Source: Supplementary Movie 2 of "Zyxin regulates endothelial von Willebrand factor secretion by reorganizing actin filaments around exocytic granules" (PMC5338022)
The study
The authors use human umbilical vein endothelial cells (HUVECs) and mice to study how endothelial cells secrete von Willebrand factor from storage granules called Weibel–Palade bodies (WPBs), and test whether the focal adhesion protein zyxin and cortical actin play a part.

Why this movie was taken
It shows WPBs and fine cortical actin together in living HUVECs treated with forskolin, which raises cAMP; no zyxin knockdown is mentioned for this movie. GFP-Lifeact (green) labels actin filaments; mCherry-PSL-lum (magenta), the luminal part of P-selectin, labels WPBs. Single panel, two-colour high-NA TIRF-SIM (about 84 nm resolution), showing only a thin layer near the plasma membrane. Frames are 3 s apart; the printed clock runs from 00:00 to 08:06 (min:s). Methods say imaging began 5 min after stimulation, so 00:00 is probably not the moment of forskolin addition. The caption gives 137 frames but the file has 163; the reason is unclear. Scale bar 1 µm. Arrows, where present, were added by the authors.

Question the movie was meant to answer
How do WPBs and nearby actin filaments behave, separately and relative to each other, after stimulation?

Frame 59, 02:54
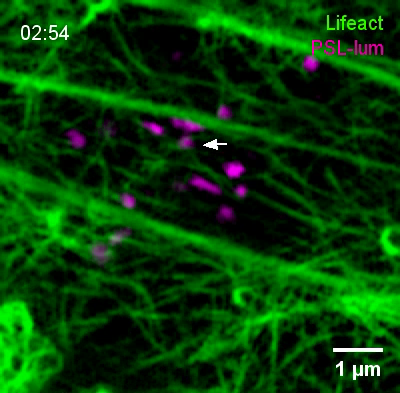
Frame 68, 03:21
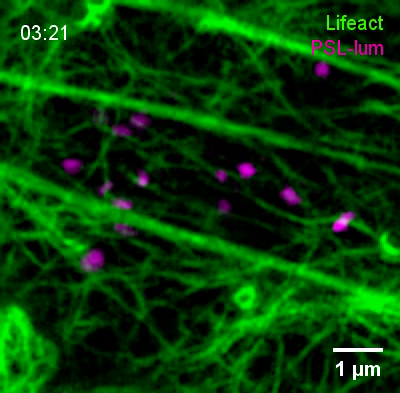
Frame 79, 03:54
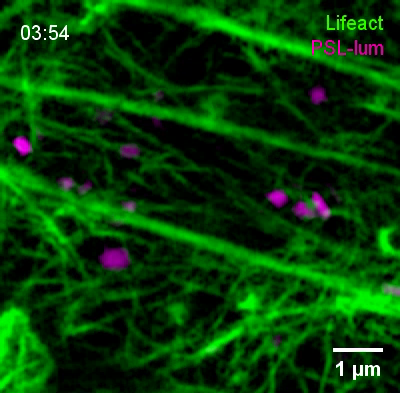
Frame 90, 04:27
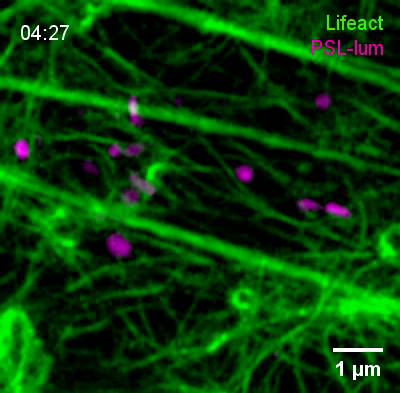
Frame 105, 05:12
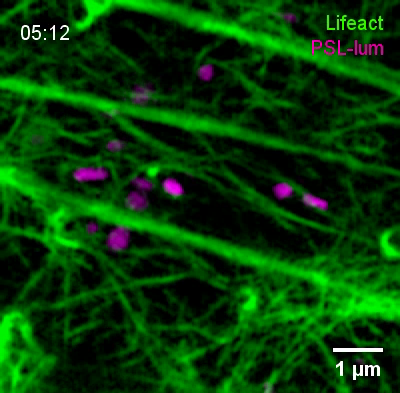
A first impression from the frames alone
One WPB appears to spend over three minutes as a swollen sphere with full cargo before emptying, then passes through a late actin coat. Seen: a long rod is replaced by a round body between 02:42 and 02:45, wears a brief Lifeact outline near 02:51, recovers its PSL-lum, enlarges to about 0.5 µm, drifts slightly, loses most PSL-lum at 06:03-06:09, gains a coat by 07:24 and scatters its residue at 07:30. Established: transient fusion can collapse WPBs to cargo-retaining spheres. Inference: this may be a complete staged sequence in one granule: narrow-pore or resealed fusion, a long swollen intermediate, full opening, then actin-driven expulsion. The first actin coat may have stabilised or resealed the granule and the second expelled its contents. An end-on rod would not readily explain the lasting enlargement.

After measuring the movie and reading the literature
Granule lingers as sphere three minutes before emptying
In a stimulated blood-vessel cell, one secretory granule (the only one followed from start to end) moved about as a full, round body for a little over three minutes before it suddenly emptied and actin gathered over it; a published still series that appears to show the same granule leaves that wait out.

What cannot be tested comes first: no movie here carries a pH or fluid-phase marker, so whether this granule fused early and resealed is unknown, and the account rests on one granule.

Weibel-Palade bodies are rods until they fuse, when they usually round up and release von Willebrand factor. The observation is that one granule stays round and full for over three minutes first. It holds.

A rod 0.8 um long fades below the lower stress fibre and is gone at 02:45, when a round body appears 0.51 um away. The body is tracked in 68 of 68 frames to 06:06. Its cargo signal dips at 02:54-02:57, recovers, and falls almost eightfold between 06:00 and 06:06. It is nearly twice as wide as the rod from the start; later growth is within scatter. A dim remnant in a partial actin hole outlasts the cargo by about 25 s, favouring release over retreat from the surface. Actin then brightens to 2.6 times background at 07:27 and the residue scatters at 07:30.

Two parts of the first account fail. The body does not drift slightly: early on it moves about 200 nm per frame and wanders half a micrometre, settling about 90 s before emptying. A continuously open pore would be expected to anchor it. And the first Lifeact outline is a filled patch no brighter than many random sites, so a stabilising coat is not shown.

Transient fusion leads narrowly. It is known to round and swell these granules while large cargo stays, with rounded bodies found minutes later, and this reporter is considered too large for the lingering-kiss pore. The main rival, almost as likely, is a separate unfused round granule that arrived as the rod left; the off-axis jump and early motion fit it.

The full sequence was seen in none of five other movies. A lasting full sphere was seen in one, after zyxin knockdown, and a second appears in this movie without emptying. Two single-event movies show fast loss instead.

The source paper appears to show this granule as the control row of Figure 2g. By eye, its '-9 s' tile is frame 52 and its '0 s' tile frame 117, 195 s apart on the movie clock; '27' and '36 s' are about 80 s apart. The wait is missing from figure and text. I could not register the images numerically and cannot say why the labels differ. Overall: a real, under-reported event of a known kind.

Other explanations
1. A separate, never-fused round WPB entered the TIRF layer as the rod left; it docked and fused once. About 0.4. For: early free-granule-like motion, off-axis jump, rod already fading from f51, round bodies elsewhere in this cell; one fusion at f122-123 explains the rest. Against: exact swap in one interval.
2. Continuous lingering kiss through an open narrow pore. About 0.1. For: reporter too large for that pore. Against: 205 nm steps and 0.5 um wandering.
3. End-on rod. Below 0.05. Against: 0.33-0.42 um against rod width 0.22 um, kept for over 60 frames.
4. The f122-123 loss is retraction rather than release (the paper's reading of post-collapse dimming). About 0.25, as an alternative reading of that step only. For: residue brightens again at f149-151. Against: remnant and partial hole stay in the TIRF plane to about f132.
5. Merger with another WPB: not excluded; no merger seen with the small granule beside it at f94-102.
6. Drift or repeated frames: excluded.

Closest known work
Nearest, PMC4169479 (opened by search terms): transient fusion turns WPBs into swollen spheroids that retain VWF, are found inside cells several minutes later with extracellular dye, and support cumulative exocytosis. Same: rod-to-sphere, swelling, retained large cargo, minutes. Left as new: one body followed from its full round stage to its own sudden emptying, with actin imaged; the passages read do not show this.
PMC5558267 (opened by search terms): lingering kiss about 10% of events under strong stimulation; same reporter too large for its pore; fused structures can last over 300 s with actin blocked; notes that recaptured neuroendocrine granules can re-fuse.
PMC5338022 (source, opened): framework, coat, lasting spheres after zyxin knockdown.
Abstracts only, not opened: PMC8794916, PMC6166140, PMC3843139, PMC9167223. Babich 2008 and Nightingale 2011 known only through the papers above.

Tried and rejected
Threshold tracking lost the body at f64-67; replaced by watershed. Backward rod tracking switched to a neighbouring granule before f47, so that history is not used. First Lifeact patch failed the 95th percentile test against random sites; the late coat passed it but not the 99th. Progressive enlargement rejected. Drift and duplicate frames rejected. Loading the figure for numerical registration gave no output. The call allowance is spent, so no further test could be added.

